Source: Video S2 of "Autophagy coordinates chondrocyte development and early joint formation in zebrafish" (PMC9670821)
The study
The authors made a zebrafish line with a 5 bp CRISPR deletion in atg13, a gene needed to start autophagy, and compared mutant and wild-type larvae for autophagy, cartilage cells, jaw joints and jaw function.

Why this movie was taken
It belongs to the test of jaw function. High-speed movies of 1000 frames were made of live larvae at 5 days post fertilization, wild type and atg13 homozygous mutant. The authors distinguish two jaw movements, mouth (feeding) and buccal (breathing); for each they counted movements and measured the distance between upper and lower jaw at the widest openings. This file shows one larva in a single panel, greyscale transmitted light, with no fluorescent marker. It has 81 frames; frame rate, scale and how they relate to the original 1000 frames are not given. The genotype is not labelled: the file is probably one of a wild-type/mutant pair, and being second suggests the mutant, but this is unsure.

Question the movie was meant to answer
Does the larva move its jaw at the mouth and buccal positions, how often, and how far?

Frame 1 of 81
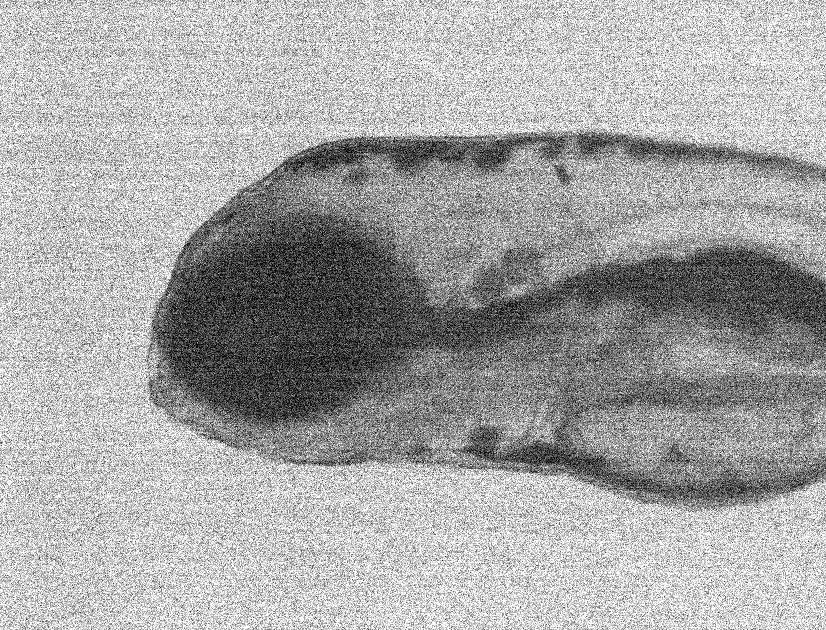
This 5-day larva, seen from the side, has a head built to pump water and, soon, to catch prey. At this age the lower jaw is mainly Meckel's cartilage, hinged on the palatoquadrate at the jaw joint below the eye, with the hyoid (ceratohyal) cartilages supporting the mouth floor behind it. In zebrafish generally, the adductor mandibulae closes the mouth, while ventral muscles running to the jaw and hyoid open it and move the floor, driving water over the developing gills. Here the melanin-filled eye hides much of the joint region, so jaw function has to be read from the mouth tip and the ventral outline of the head. Behind the head, the pericardial region leads into the rounded belly.

The experiment asks whether losing Atg13, and so the start of autophagy, alters cartilage and joints enough to change how often and how widely the jaw moves. Autophagy itself is invisible here, and the genotype is unlabelled.

The mouth is slightly parted: the jaw tip sits a little below the snout as a blunt end rather than tucked against it. The larva has therefore probably been caught partway through a small stroke, although one frame cannot say whether the jaw is opening or closing.

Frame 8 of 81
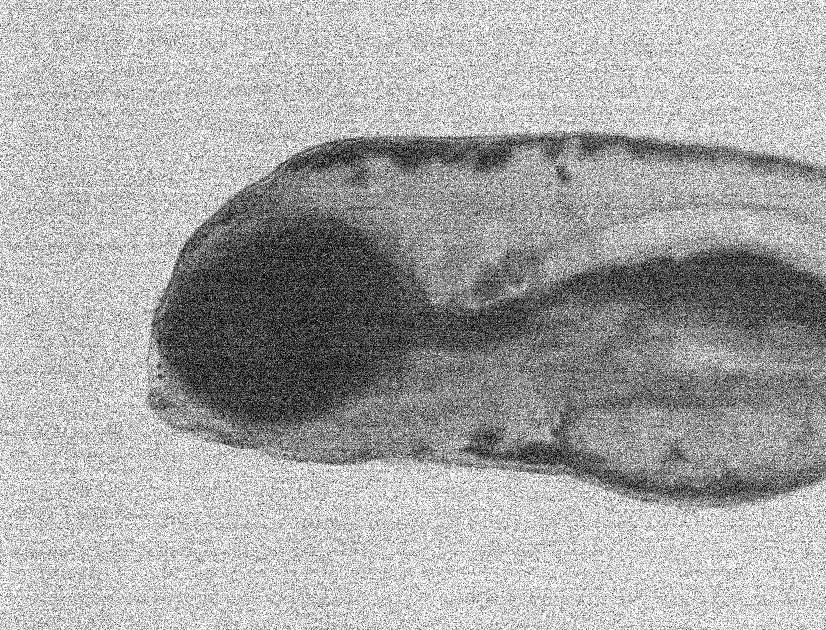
The larva is working its lower jaw in small, repeated strokes. The slightly lowered jaw of frame 1 is shut at frame 2, drops fully away from the snout at frame 3, is back against it by frame 4, stays there through frame 7 and has dropped again at frame 8. The eye and the pigment cells of the head and belly hold still, so the jaw itself is rotating rather than the whole head. Frame 1 therefore looks like part of a stroke, not prolonged rest.

As the tip falls by roughly 8% of the eye's height, the mouth floor behind it is drawn inward under the eye, and slightly so behind the eye as well, instead of bulging downward. Probably the ventral muscles between the hyoid and Meckel's cartilage pull the jaw down, and the adductor mandibulae then closes it. The small gape and quick repeat suit breathing better than a feeding strike, though so few openings cannot establish a rhythm. The jaw joint is mobile in this larva, but that alone does not reveal its genotype.

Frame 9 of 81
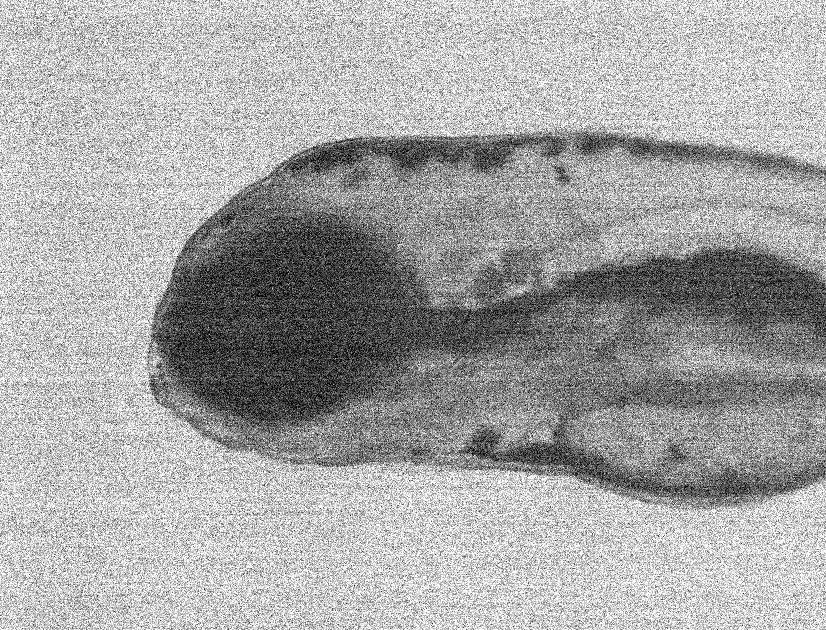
The larva has closed its mouth again within a single frame step, ending the stroke that was open at frame 8. The jaw tip swings up against the snout while the eye and the pigment cells over the head and belly stay put, so Meckel's cartilage is again turning on its joint. The adductor mandibulae probably drives this closure as the ventral openers relax.

The mouth floor fits that reading. The flattened, slightly notched outline under the eye at frame 8 is now a smooth, fuller curve from the jaw tip back to the hyoid region, as expected if tissue between jaw and hyoid is no longer being pulled. The floor behind the eye also returns outward, by only about 1.5% of the eye's height, so the hyoid region takes a small part in the stroke that shows mainly at the mouth. This is not yet a separate buccal movement.

Closing is as abrupt as opening, and the jaw returns fully without visible sticking. With the frame rate unknown, neither true speed nor peak gape can be judged, since a wider opening could fall between frames.

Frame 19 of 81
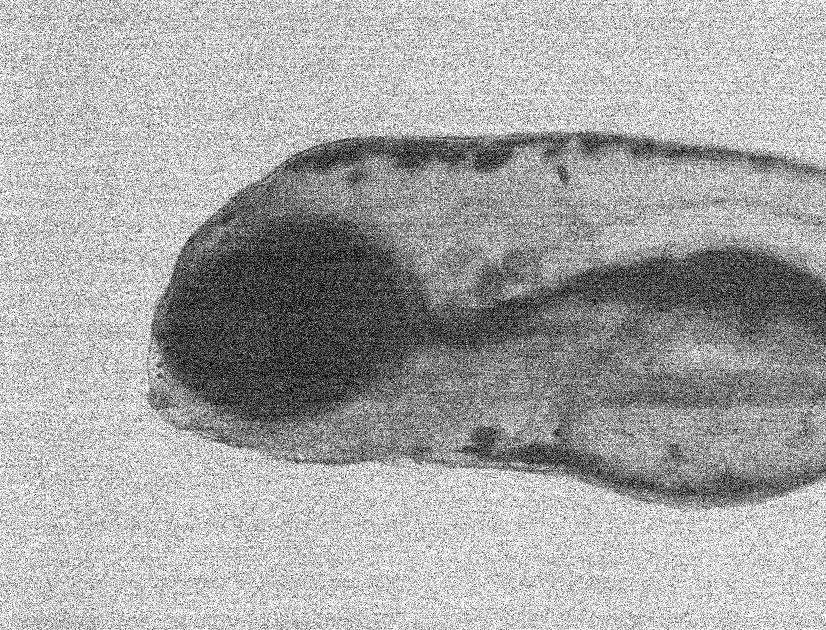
The larva makes two more jaw strokes in this interval, at frames 13 and 19, with the mouth closed between them. In both, Meckel's cartilage swings down on the jaw joint and its tip drops from the snout, then is back up one frame later after frame 13, while the pigment cells over the head and near the heart barely move.

Frame 12 shows something the earlier strokes did not: the mouth is still shut, yet the floor beneath the eye is already drawn inward, smoothing the step that the resting outline has behind the eye. At frame 13 the jaw falls and the drawn-in stretch reaches back behind the eye. The protractor hyoideus would explain this order, since larval zebrafish use it to constrict the mouth cavity [PMC4601018] and in adults it both lifts the hyoid bars and lowers the mandible [PMC2270811]. This is a first hint of a small buccal movement that begins before the mouth opens.

The openings at 3, 8, 13 and 19 are five or six frames apart, so there is no long pause here. The repeatable small stroke fits breathing but does not identify genotype.

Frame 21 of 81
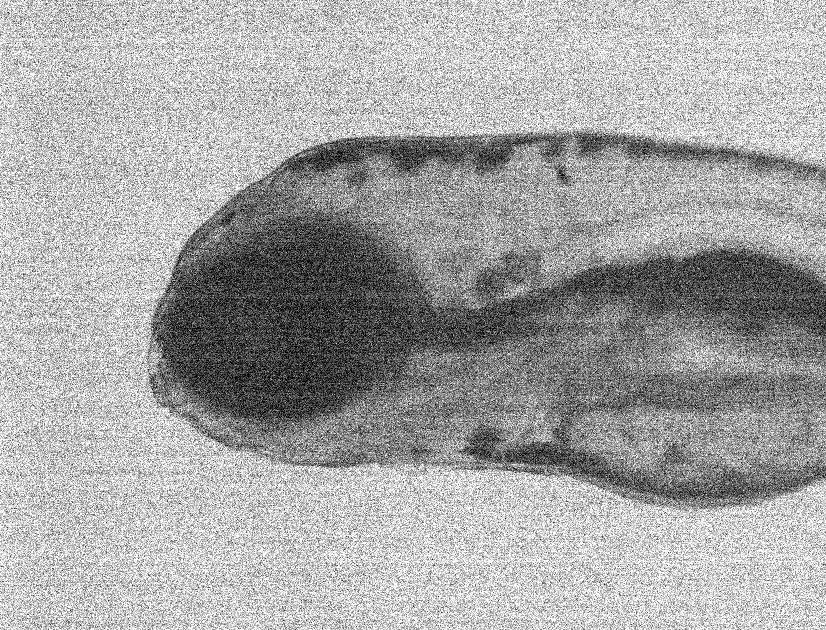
The larva ends the frame 19 stroke by snapping its mouth shut within one frame step. By frame 20 the jaw tip has risen toward the snout while the eye and pigment cells stay put, so Meckel's cartilage has swung back on the jaw joint. The adductor mandibulae probably supplies this pull as the ventral openers relax, and elastic recoil of the stretched floor tissue could help. The floor beneath the eye loses its flattened line and returns to a rounder slope.

At frame 21 the jaw stays closed. The floor, under the eye and behind it, was still very slightly drawn in at frame 20 and has now recovered, so it may settle a moment after the jaw.

As after frame 8, the open phase is short and closure looks complete, so this joint shows no obvious catching. Small, brief openings remain consistent with breathing, without revealing the genotype.

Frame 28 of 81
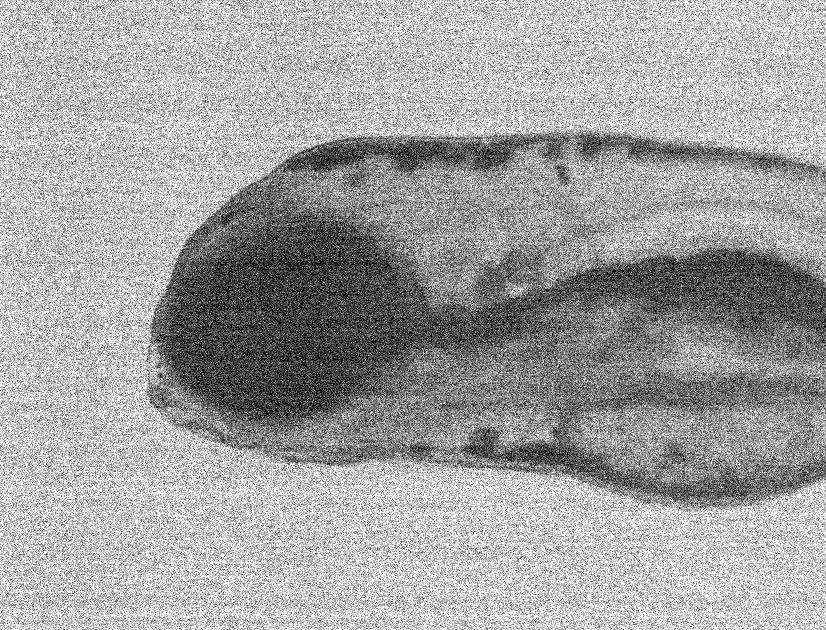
The larva makes two strokes in quick succession, opening its mouth at frame 26, shutting it at frame 27 and opening it again at frame 28. Each time Meckel's cartilage swings down on the jaw joint, its tip standing off from the snout, while the eye and the trunk pigment cells stay still. The mouth is shut from frame 22 to 25.

At frame 25 the floor beneath the eye is drawn inward while the jaw tip is still up, as at frame 12, and the jaw drops one frame later. This repeats the order seen before frame 13: the mouth floor constricts first, then the jaw falls. Probably the protractor hyoideus starts to shorten before the jaw gives way, though the adductor mandibulae relaxing late would look the same.

When the jaw is down, at 26 and 28, the outline behind the eye is drawn in as well, so the hyoid region moves with the jaw. Openings at 3, 8, 13, 19, 26 and 28 are unevenly spaced, from two to seven frames, favouring recurrent small breathing movements with variable timing, although strokes between frames may be missed.

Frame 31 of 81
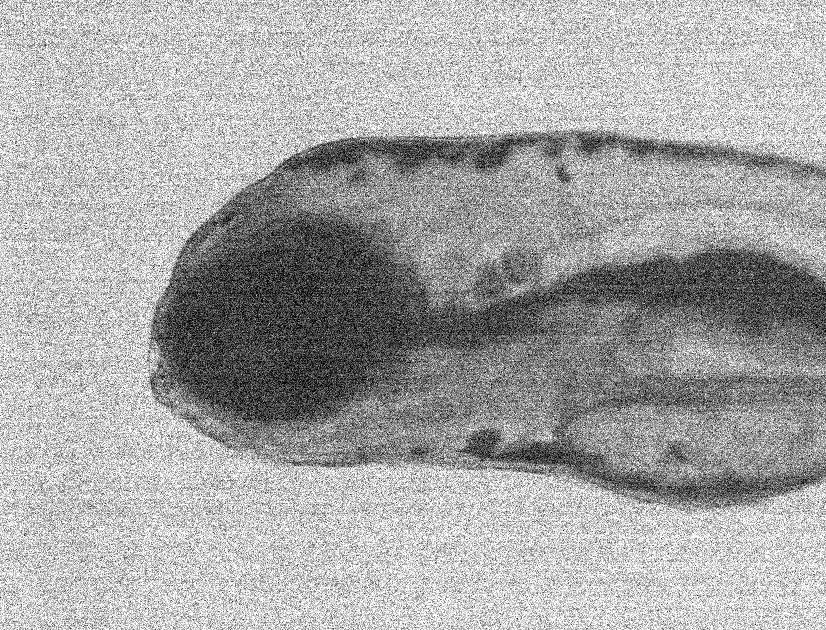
The larva ends the frame 28 stroke by raising its lower jaw, and the mouth is closed through frame 31. Meckel's cartilage is already up at frame 29, with its tip against the snout, while the floor beneath and behind the eye is still partly drawn in. By frame 30 the floor has become a smooth slope, while the eye stays still. The adductor mandibulae probably does the closing as the ventral openers relax.

The floor therefore settles about one frame after the jaw here. The hyoid may be released later than the jaw, or the soft floor may simply recoil more slowly. A slight notch behind the jaw tip at frame 31 belongs to the closed posture rather than a new opening.

Tissue just in front of the belly pulses steadily, about once every two and a half frames as sampled since the movie began, as the heart would. The jaw does not share that regularity, so its strokes are not just passive movement from the heartbeat.

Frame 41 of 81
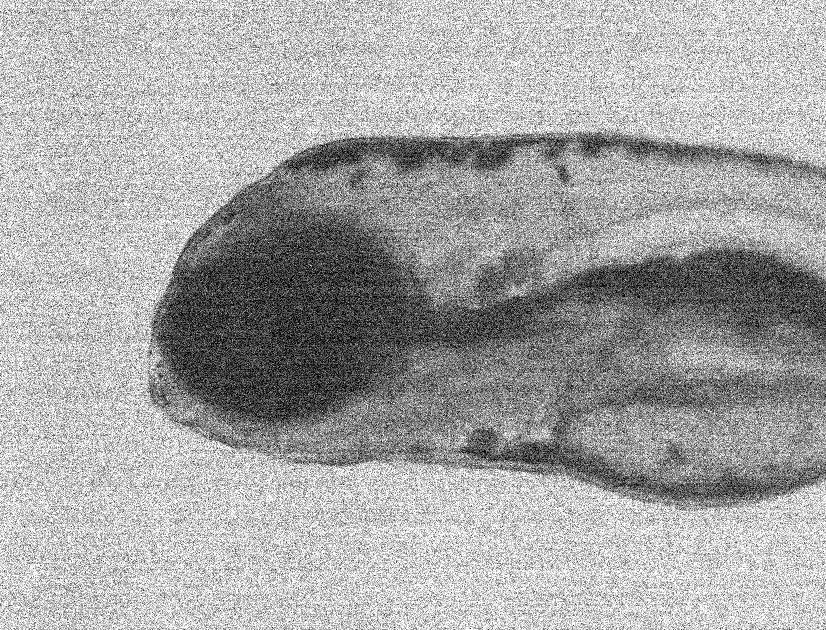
The larva makes two more jaw strokes in this interval and, between them, moves its mouth floor without opening its mouth. Its mouth is closed at frames 32 and 33, open at 34, only partly closed at 35 and shut from 36 to 40. This closure takes two frame steps, unlike the earlier single-step ones. At frame 41 the jaw is dropping again, about half as far as at frame 34.

At frame 37 the floor beneath the eye is drawn inward with the jaw tip still up, and at frame 38 the region behind the eye follows while the mouth stays shut. The floor has recovered by 39, is drawn in again at 40, and the jaw falls at 41. The movement at 37 and 38 is the closest yet to a buccal stroke on its own, running from front to back, although a brief opening between frames cannot be excluded. The protractor hyoideus could produce both events, opening the mouth only when the adductor mandibulae lets go.

The openings at 28, 34 and 41 are six and seven frames apart. Differing gape may reflect different strokes or different moments caught within them, and does not settle genotype.

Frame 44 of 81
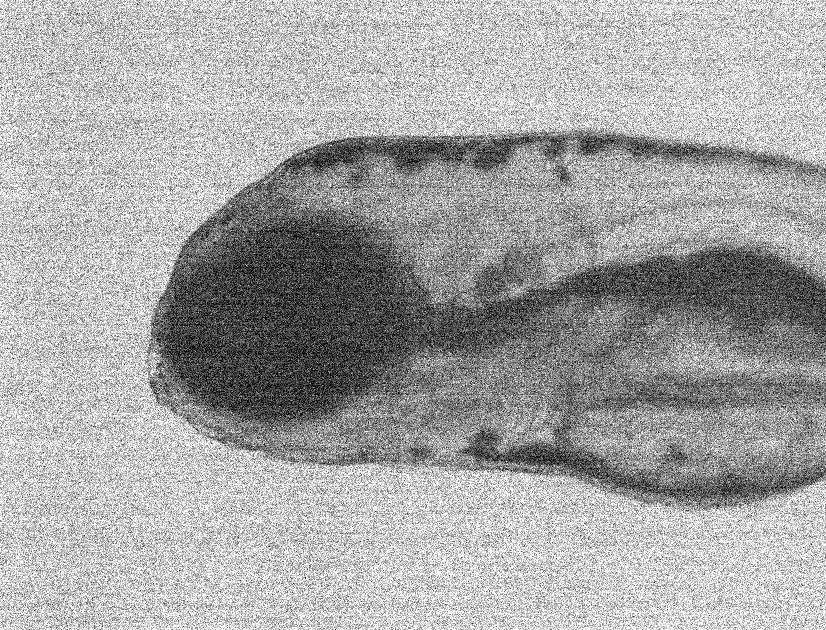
The larva finishes the frame 41 stroke by closing its mouth at frame 42, then begins to constrict its mouth floor again at frame 44. Meckel's cartilage is up against the snout by frame 42 and stays there. The floor beneath the eye is still slightly drawn in at 42 and 43, while the region behind the eye has almost returned to its resting outline, including the small step it normally has there.

At frame 44 that step disappears, not because the floor has relaxed but because the stretch under the eye is pulled inward while the tissue behind it stays out. The posture matches frames 12, 25, 37 and 40, and of those earlier examples all but 37 came directly before the jaw dropped.

The adductor mandibulae probably raises the jaw, and the protractor hyoideus probably then constricts the floor with the mouth shut. In fish generally, constricting a closed mouth helps push water back over the gills. That would make this a small buccal movement, though water flow is not visible.

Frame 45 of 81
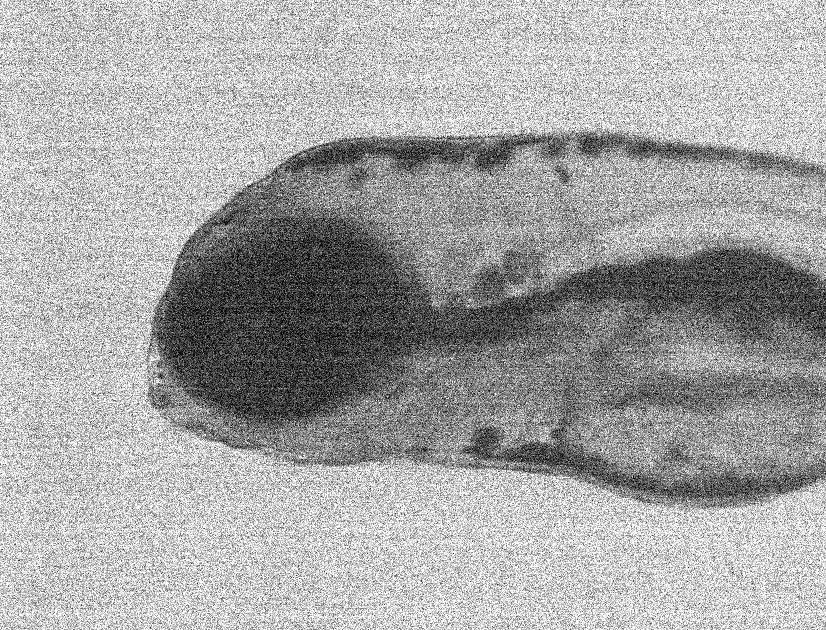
The larva opens its mouth at frame 45, one frame after its mouth floor was drawn in. Meckel's cartilage swings down within one frame step: its tip sits lower and stands off from the snout as a blunt knob, and the floor beneath the front of the eye stays pulled straight, while the eye and the pigment cells near the heart hold still.

The region behind the eye, which was still out at frame 44, is now drawn inward too, much as at frames 28 and 41. The pull therefore spreads from front to back as the jaw falls. An inward floor fits the protractor hyoideus, lifting the hyoid and lowering the jaw, better than the sternohyoideus, which lowers the hyoid and should push the floor out [PMC2270811]. The floor shift remains only about 1.5% of the eye's height, so the buccal part of the stroke is small.

Only four frames separate this opening from the one at frame 41, against six and seven before, so spacing is uneven. The joint can evidently reopen with little pause after closing.

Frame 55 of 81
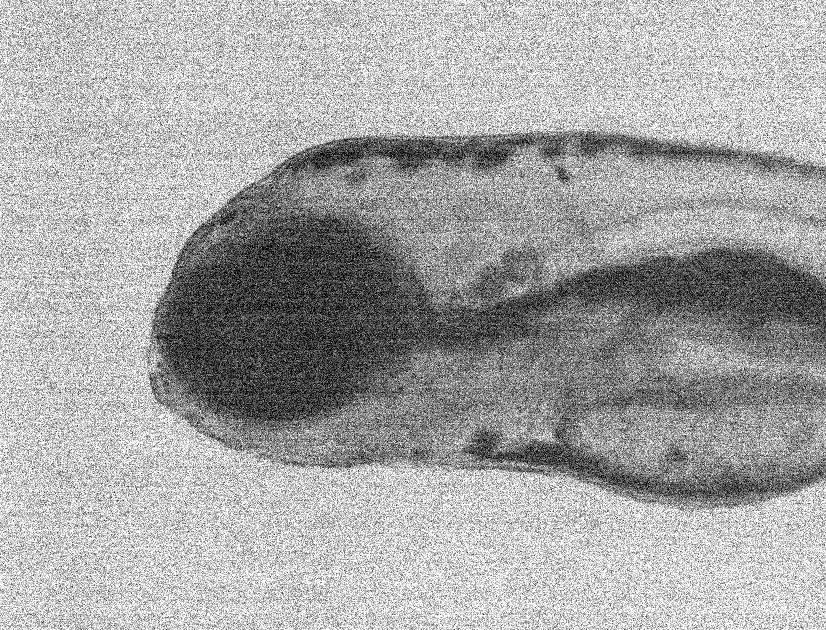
The larva closes the frame 45 stroke and keeps pumping, opening its mouth at frames 48 and 52 and ending this interval with it shut. Meckel's cartilage is up at frame 46 and still up at frame 47, where the floor beneath the eye is drawn inward before the jaw falls at frame 48. The jaw is raised again from 49 to 51, drops at frame 52 with the floor pulled straight, and is back against the snout at frame 53. By frame 55 the floor forms a full, smooth curve, as expected once the ventral openers have relaxed and the adductor mandibulae has raised the jaw.

Frame 47 is another case of the floor moving before the jaw. Before frame 52 no such step was caught, perhaps because it fell between frames.

The gaps of three and four frames suggest faster pumping than around frames 28 to 41, perhaps because the hindbrain drive varies. Repeated small openings with full closure argue against a locked joint, but cannot exclude subtler changes or reveal genotype.

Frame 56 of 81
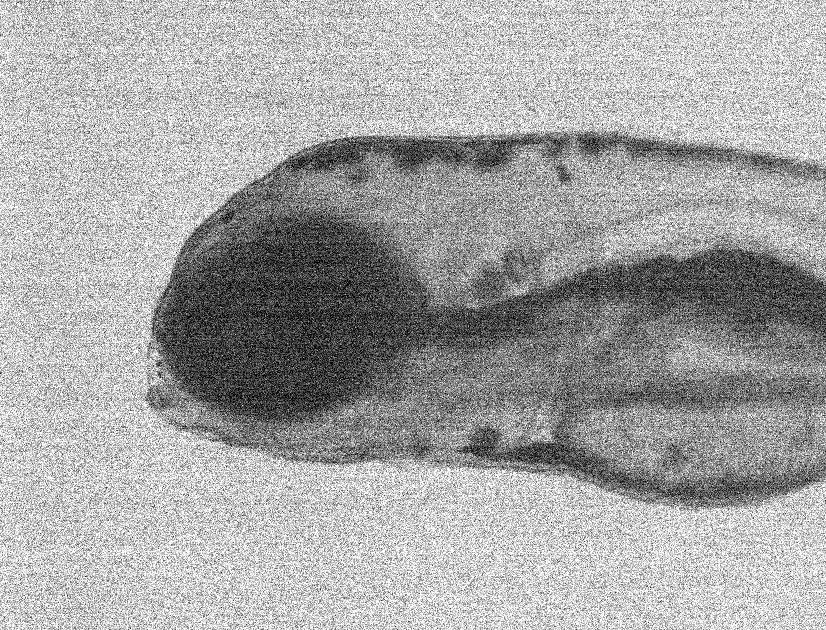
The larva opens its mouth again at frame 56, one frame after the jaw was shut and the floor fully rounded. Meckel's cartilage has rotated down on the jaw joint: its tip now stands out as a blunt knob, with thin, pale tissue, probably the lip or mouth lining, spanning the gap to the snout. The full curve beneath the front of the eye has become a straighter, doubled line, while the eye and the pigment cells near the heart hold nearly still.

The floor is drawn inward rather than pushed out, both under the eye and behind it, and by more than in any stroke so far, a little over 2% of the eye's height at most. The ventral muscles probably shorten between jaw and hyoid, with the hyoid lifted as the jaw falls, so the mouth cavity shows no buccal expansion.

This opening comes four frames after the one at frame 52, matching the four-frame gap before that. The joint still opens freely, with one of the wider gapes seen so far, close to those at frames 3, 8 and 34.

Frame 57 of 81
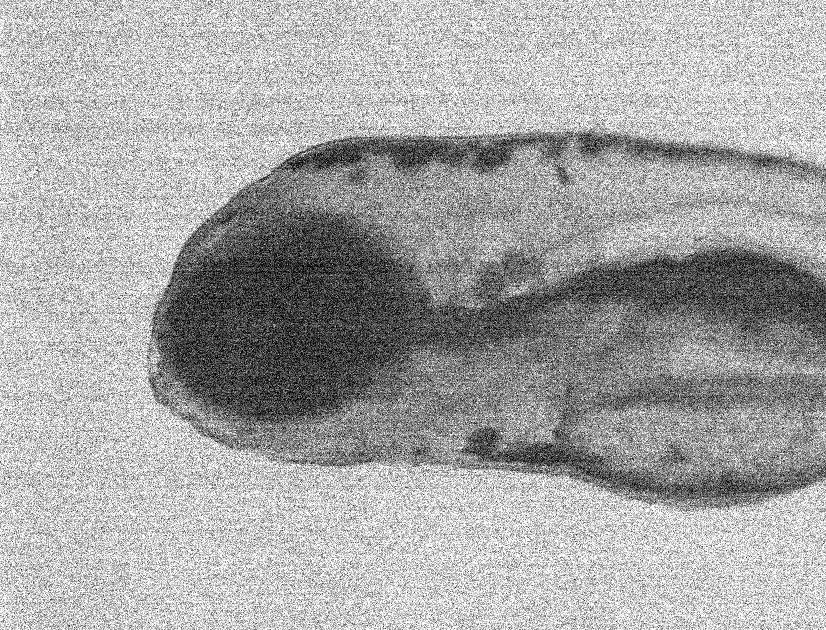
The larva has already closed the frame 56 stroke, with Meckel's cartilage swung up on the jaw joint. Its tip lies against the snout again, the pale tissue that spanned the gape has folded away, and the straightened floor beneath the front of the eye has become a fuller slope, while the eye and the pigment cells near the heart stay put. The adductor mandibulae is probably pulling the jaw up as the ventral openers let go.

The floor under and behind the eye is still about half drawn in, as at frame 29. This is a second clear hint that the jaw rises before the hyoid region settles, though slower recoil of soft tissue would look the same.

With the mouth shut at frames 55 and 57, the whole opening fits within two frame steps. Strokes this brief can easily be missed or caught off their peak, so counts and gape from these frames are minimum estimates.

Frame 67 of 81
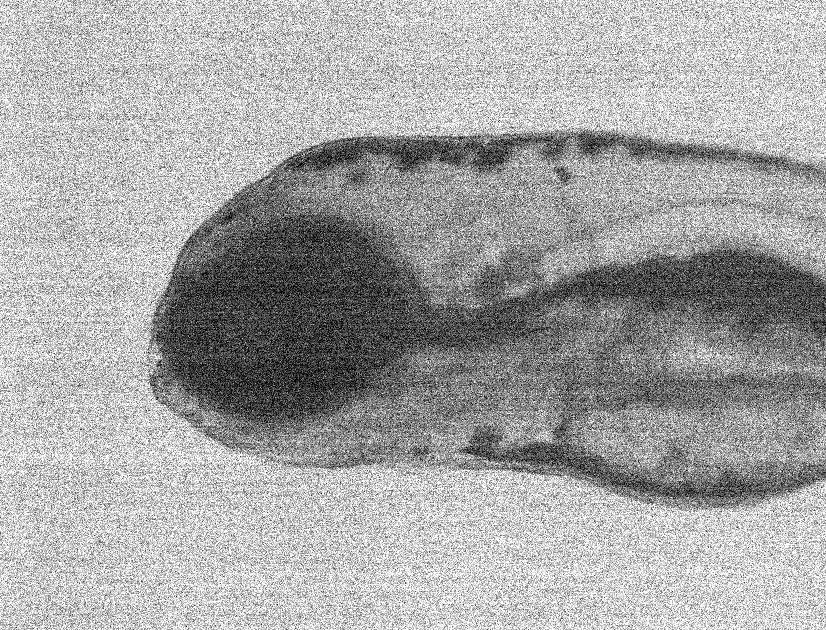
The larva makes one clear jaw stroke in this interval, at frame 65, and a much smaller one at frame 61. After a shut stretch from frame 58 to 60, the jaw tip sits slightly low at frame 61 with the floor beneath the eye drawn in, and the mouth is closed or nearly so at 62 and shut at 63 and 64. This may be a weak stroke or a full one caught near its end. At frame 65 Meckel's cartilage has swung fully down: its tip stands off from the snout with pale lip or mouth-lining tissue across the gap, and the floor beneath and behind the eye is pulled inward. By frame 66 the jaw is up and the floor has already rounded out, and both stay so at 67. The ventral openers and then the adductor mandibulae probably drive this in turn.

Unlike after frame 56, the floor shows no lag behind the jaw here, so that delay is not constant.

The openings at 56, 61 and 65 are five and four frames apart, in line with the pace since frame 41. The joint shows no obvious stiffening.

